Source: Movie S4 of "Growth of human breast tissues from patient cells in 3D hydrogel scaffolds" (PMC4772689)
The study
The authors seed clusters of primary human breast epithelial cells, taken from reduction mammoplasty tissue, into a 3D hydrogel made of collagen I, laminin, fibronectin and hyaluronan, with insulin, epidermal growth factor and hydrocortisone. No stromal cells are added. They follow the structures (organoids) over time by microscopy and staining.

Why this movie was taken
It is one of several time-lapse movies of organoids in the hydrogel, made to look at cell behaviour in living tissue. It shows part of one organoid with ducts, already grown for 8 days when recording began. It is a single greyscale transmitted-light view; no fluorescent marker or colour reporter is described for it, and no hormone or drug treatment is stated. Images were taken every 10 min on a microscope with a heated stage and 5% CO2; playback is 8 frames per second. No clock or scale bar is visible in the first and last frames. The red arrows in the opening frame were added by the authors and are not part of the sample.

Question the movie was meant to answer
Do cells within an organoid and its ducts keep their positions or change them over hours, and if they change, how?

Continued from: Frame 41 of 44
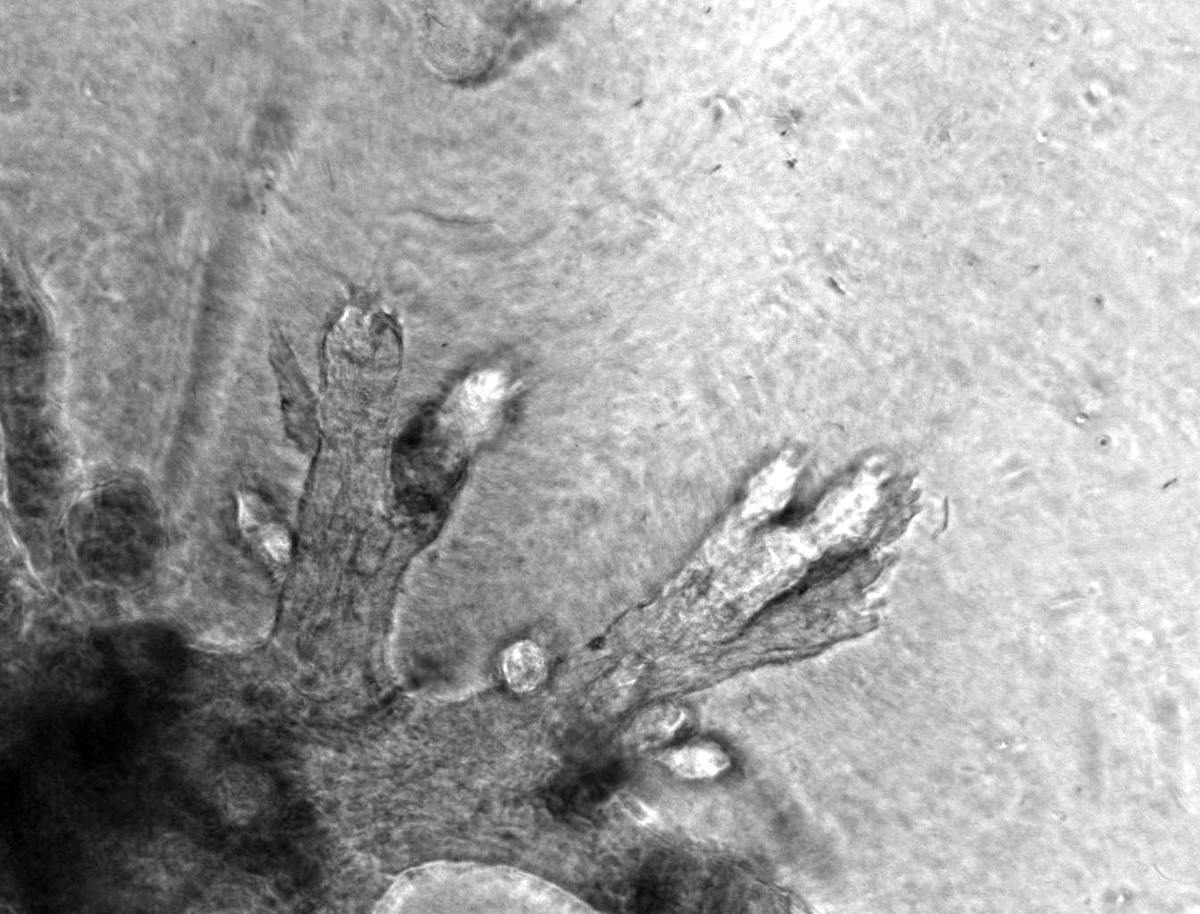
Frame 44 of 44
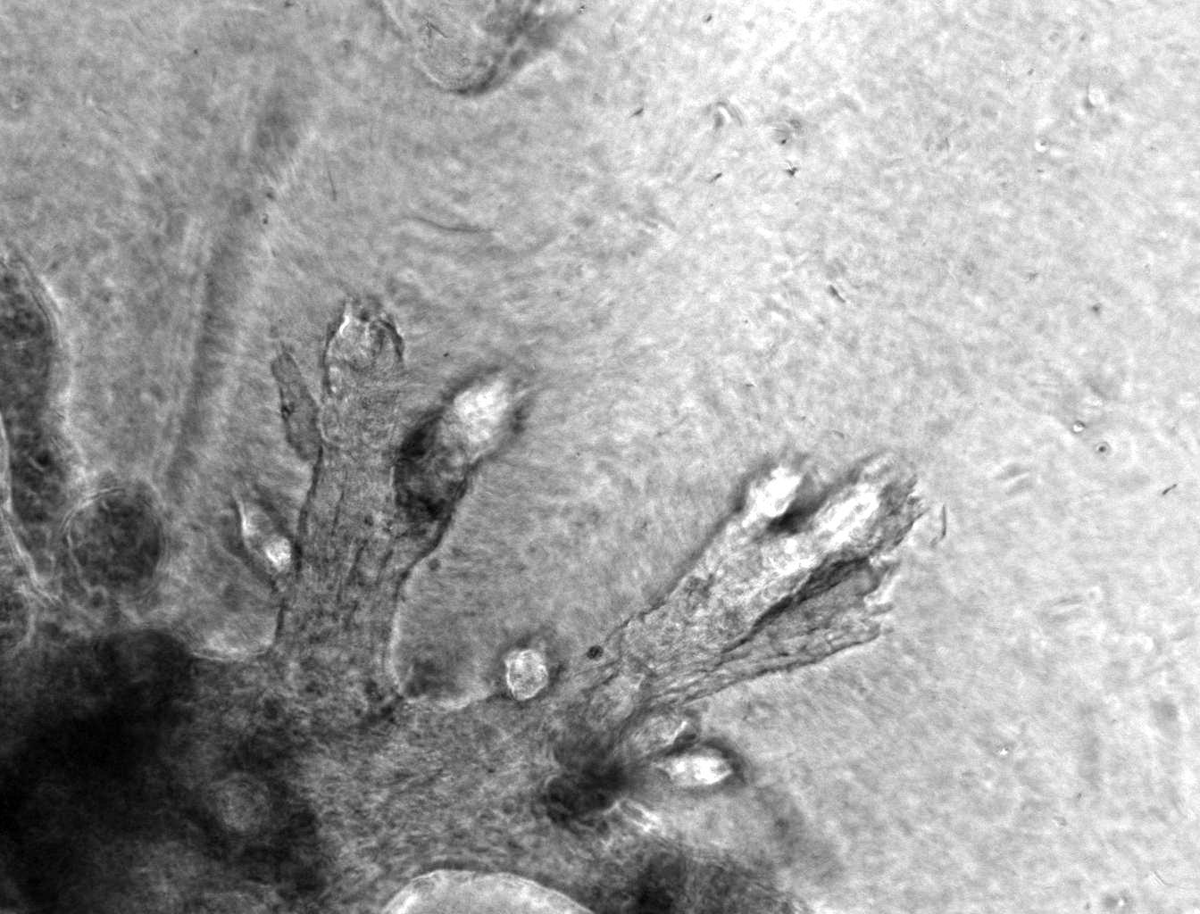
The duct fronts make small adjustments in the last 30 min, with no new growth. The splayed duct's upper finger loses its clear fork and becomes shorter, broader and ragged, while the first duct's head stays about where it was and its fine crown spikes give way to an uneven rim. The thin side branch on that duct also blunts. The small round bud at the junction becomes angular, perhaps because its cells pull unevenly on the gel. The gel still creeps inward slightly.

In the splayed duct's lower half, lengthwise streaks become clearer, probably cells aligned along the axis, though focus may contribute.

After the held opening, nearly six hours show a stable branch layout with edge cells extending and withdrawing, and interior cells that do not keep their places. They streamed toward the base in the first duct and toward the splayed duct in the base, fastest in roughly the first two and a half hours, and then crept on slowly. The arrowed directions are thus supported in both stretches. Passage around the corner, or far into the second duct, remains unproven because no single cell can be traced.

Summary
Human breast epithelial cells, without added stromal cells, have formed branched ducts that stay joined at a shared base in a collagen- and laminin-containing gel. The opening image is held through frame 9, so nearly six hours of change follow.

The main event is collective streaming inside the tissue. From frame 9 to about frame 25 (2.7 h), cells in the middle of the first duct moved toward the base, and cells in the base moved toward the splayed duct, by roughly a fifth to a quarter of a duct width, while adjoining gel moved much less. The streams then slowed to about a third to half of that speed and did not reverse.

The gel converged on the organoid throughout, fastest at the start, probably through actomyosin traction, although gel settling could contribute. Duct ends extended and withdrew protrusions, but no duct gained lasting length. The first duct ended about a tenth shorter to its rounded head and less to its leading point; tilt or focus could contribute.

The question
Cells do not keep their positions. Inside the tissue they move as a group: the grain slides past slower margins along the first duct and the base, in the directions of the authors' arrows (clearest in frames 13 to 25). At the edges, cells extend, withdraw and reshape the tips within an hour or so.

The full route is not proven. Motion nearly vanishes at the corner between the two streams, and beyond the root of the splayed duct it is weak or inward. No single cell can be followed from one duct into the other. In other human mammary organoids, cells moved back and forth within a branch and tracked cells did not enter neighbouring branches [PMC10903482]. Sparsely labelled nuclei in 3D would be needed to decide here.

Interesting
1. Streaming toward the base in the first duct and inward gel movement are both strong early and weaker later. Elsewhere, inward cell migration coincides with matrix being pulled in [PMC8115695], so the same contractile cells may drive both here. Good confidence in the streaming, moderate in the link. Test with gel-embedded beads, labelled nuclei and myosin or ROCK inhibition.

2. The splayed duct's upper finger is a knob around frame 13, a finger by frame 25, rounded again around frame 33 and forked by frame 41. It is ragged and broader in frame 44, not a clear third knob. Good confidence in reversibility; fewer than two full cycles cannot establish a rhythm. Test with longer movies, actin and myosin reporters, and comparison of timing among tips.

3. A small dark body at the splayed duct's margin lies at its edge in frame 13 but looks round and outside the outline in frame 44. It could be a dying or extruded cell, or debris revealed by a focus change. Low confidence. Test with z-stacks, a nuclear label, a live caspase-3 reporter and a membrane-permeability dye.

